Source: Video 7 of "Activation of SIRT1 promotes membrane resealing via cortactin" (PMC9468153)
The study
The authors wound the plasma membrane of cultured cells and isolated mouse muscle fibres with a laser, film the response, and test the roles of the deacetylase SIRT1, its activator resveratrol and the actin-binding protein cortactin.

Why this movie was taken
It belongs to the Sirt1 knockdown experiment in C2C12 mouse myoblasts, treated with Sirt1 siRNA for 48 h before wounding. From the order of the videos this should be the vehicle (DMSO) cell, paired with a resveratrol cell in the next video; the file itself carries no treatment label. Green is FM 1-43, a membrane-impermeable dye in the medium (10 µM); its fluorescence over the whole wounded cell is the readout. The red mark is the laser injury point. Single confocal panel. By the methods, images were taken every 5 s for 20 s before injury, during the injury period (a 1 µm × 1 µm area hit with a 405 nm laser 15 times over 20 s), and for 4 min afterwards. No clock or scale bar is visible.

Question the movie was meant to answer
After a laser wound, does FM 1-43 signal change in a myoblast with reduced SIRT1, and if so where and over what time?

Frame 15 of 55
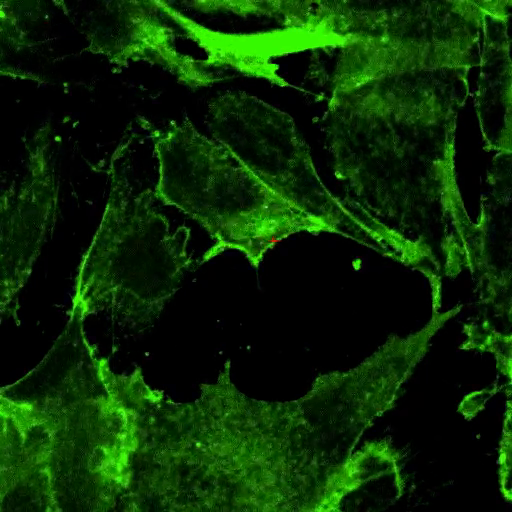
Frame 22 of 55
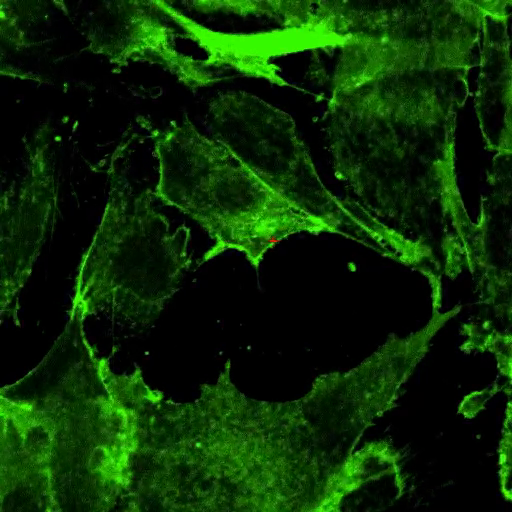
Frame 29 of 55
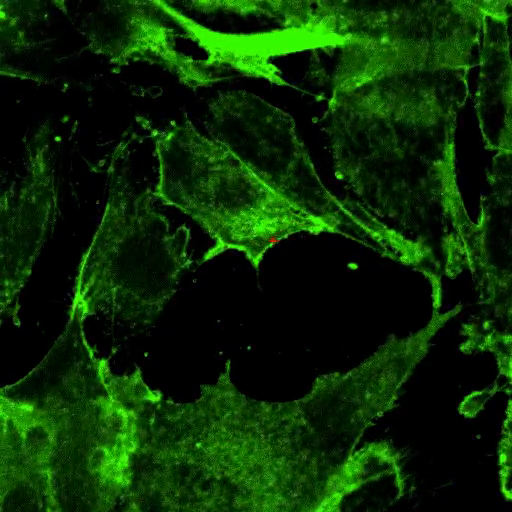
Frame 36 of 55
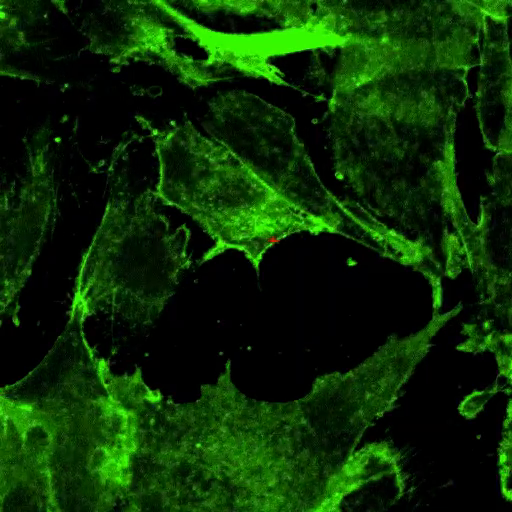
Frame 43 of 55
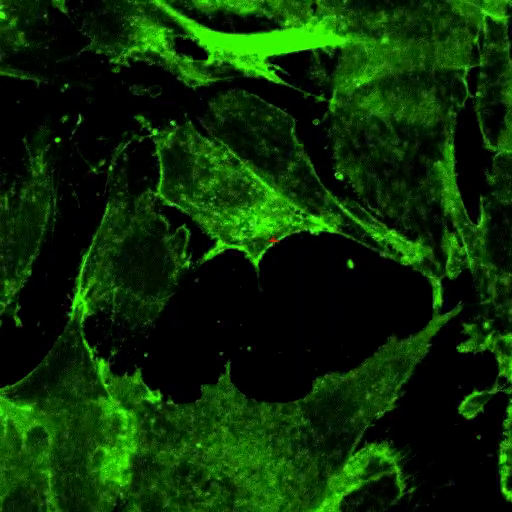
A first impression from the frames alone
An organelle-poor zone beside the wound becomes sharper after injury instead of filling with dye. Seen: at frames 11-14 diffuse FM 1-43 reaches almost to the wounded edge. From about frame 19 the strip and wedge beside the mark are distinctly dimmer than the granular cytoplasm just inward. The strip dims slightly in mid-movie and partly recovers late, while the nucleus-side cytoplasm, farther from the wound, keeps gaining dye. Known: FM dye needs lipid to fluoresce, and dense cortical actin excludes organelles. Inference: wounding may build or thicken an actin cortex that pushes ER and vesicles inward, so the strip would be a live readout of cortical actin repair, the process cortactin should act on. A simpler alternative is a pre-existing thin lamella revealed by contrast.

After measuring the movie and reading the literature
Dim rim beside wound predates the wound
In one laser-wounded muscle cell, a narrow rim that was already dim before the injury took up dye within a few frames and then nearly stopped, while the interior kept brightening, so the rim came to look like a sharper dark band; why the rim is dim was not tested.

The deciding tests cannot be run: there is no actin, ER or cell-volume signal, and my attempt to track granules failed. What follows concerns one wound in one cell.

The first reader saw a strip and wedge beside the wound darker than the granular cytoplasm inward, and proposed that wounding builds an actin cortex that pushes organelles away. The darker zone and its growing contrast are real. That the wound creates it is not supported.

The strip was dim before injury. With the red mark excluded, strip/interior brightness was 0.56-0.64 in all five pre-injury frames. On wounding, dye entered the strip early: 30 to 79 in frames 6-8 and 93 by 9-12, then 92-97 to the end. The interior rose further, 52 to 104, 177 and finally 225. The ratio therefore fell to about 0.40 late. Most of the sharpening comes from the interior rising. It was under way by frames 9-12, earlier than the first reader placed it.

Whether the strip widens is not clean. Distances to fixed brightness levels show no sustained increase after the first influx. Half-maximum width does rise, from 12.3 px before injury to about 14.7 late, and one level is temporarily wider near frame 31. Half-maximum is biased by a brightening interior, but the pre-injury comparison has no better measure. The mid-movie dip is also present: 105, 75, 103 in a mark-free region. It overlaps a compression-like jump at frames 30-31 but begins before it, so part may be real.

The likeliest account is a thin, membrane-poor lamella that loads quickly and stops, beside an interior rich in membranes. Thinness and saturation are inferences.

It did not repeat in 2 of 2 measurable movies: the late strip/interior ratio was 0.84-0.93 in Video 8 and 0.76-0.79 in Video 5, although both have shallow dips elsewhere in the profile that also existed before injury. Three more movies were opened but not measured.

The paper prints this cell in Figure 2c and plots only whole-cell dye. It reports weaker actin accumulation after Sirt1 siRNA and disconnected cortical actin (Figure S4), which makes cortex-building less likely here without testing it. The group's 2019 paper, the nearest I opened, describes disturbed vesicle fusion and a concave edge, not a dim rim. What remains is one cell in which rim and interior load differently, a small caution for reading whole-cell curves.

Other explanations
1) Wound-induced actin cortex pushing ER/vesicles inward (about 8%). For: half-maximum width rises 2-3 px, temporary 130-level widening near frame 31, real part of the dip; actin-GFP re-accumulates at wounds in this paper. Against: dim before injury; fixed-level widths not sustainedly wider; the half-maximum threshold itself rises with the interior; Sirt1 siRNA reduces actin accumulation (Fig 3d, n = 6) and cortical actin appears disconnected (Fig S4, one cell shown). Untested here: no actin or organelle signal.
2) Local loss of membrane by laser damage, bleaching, or small edge retraction (about 12%). For: dip near the mark; edge moves about 0.7 px inward. Against: strip dim before injury and gained dye during irradiation; the wedge, about 20 px away, has a similar plateau.
3) Compression or display artefact (about 10% for the sharpening; likely contributor to the dip). For: difference spike at frames 30-31; early frames visibly smoothed. Against: zone present in both segments and a darker notch beside the mark in the printed 280 s still.
4) Red mark lowering green: rejected for the zone, which remains with dilated mark pixels excluded.

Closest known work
Nearest opened: PMC6594621 (passages), same group, cell line and FM1-43 laser assay. SIRT1 inhibition or knockdown disturbs vesicle fusion or attachment and patch formation and leaves a concave membrane at the wound. Same: Sirt1-siRNA wounded edge; our 0.7 px inward shift is compatible but tiny. Differs, and left as new: only the rim-versus-interior dye time course, in one cell.
PMC9390997 (passages): unwounded cells; cortex partially excludes large complexes over about 100-200 nm, and such particles are more excluded from thin peripheral regions. Differs: no wound, no membrane dye, smaller scale than a roughly 10 px strip (about 4 µm by the paper's bar; bar-derived scale is uncertain).
PMC6636100 (passages): F-actin enriches mostly uniformly at HeLa laser wounds. No organelle displacement in passages read.
PMC8509258 (abstract opening only): review of actin in single-cell repair.

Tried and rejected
Optical flow gave inconsistent vectors (up to 7 px), texture registration failed on a library argument; no evidence either way. Half-maximum width was not taken as decisive because its threshold rises with the interior, but it goes against constant width and is reported. An earlier wording, "constant width" as proof and "almost no dip", was too strong and is withdrawn. Video 1 rejected for smearing; Videos 20, 29 not measured. The wound segment in a check and the profile in a check cross the red mark; checks exclude it.

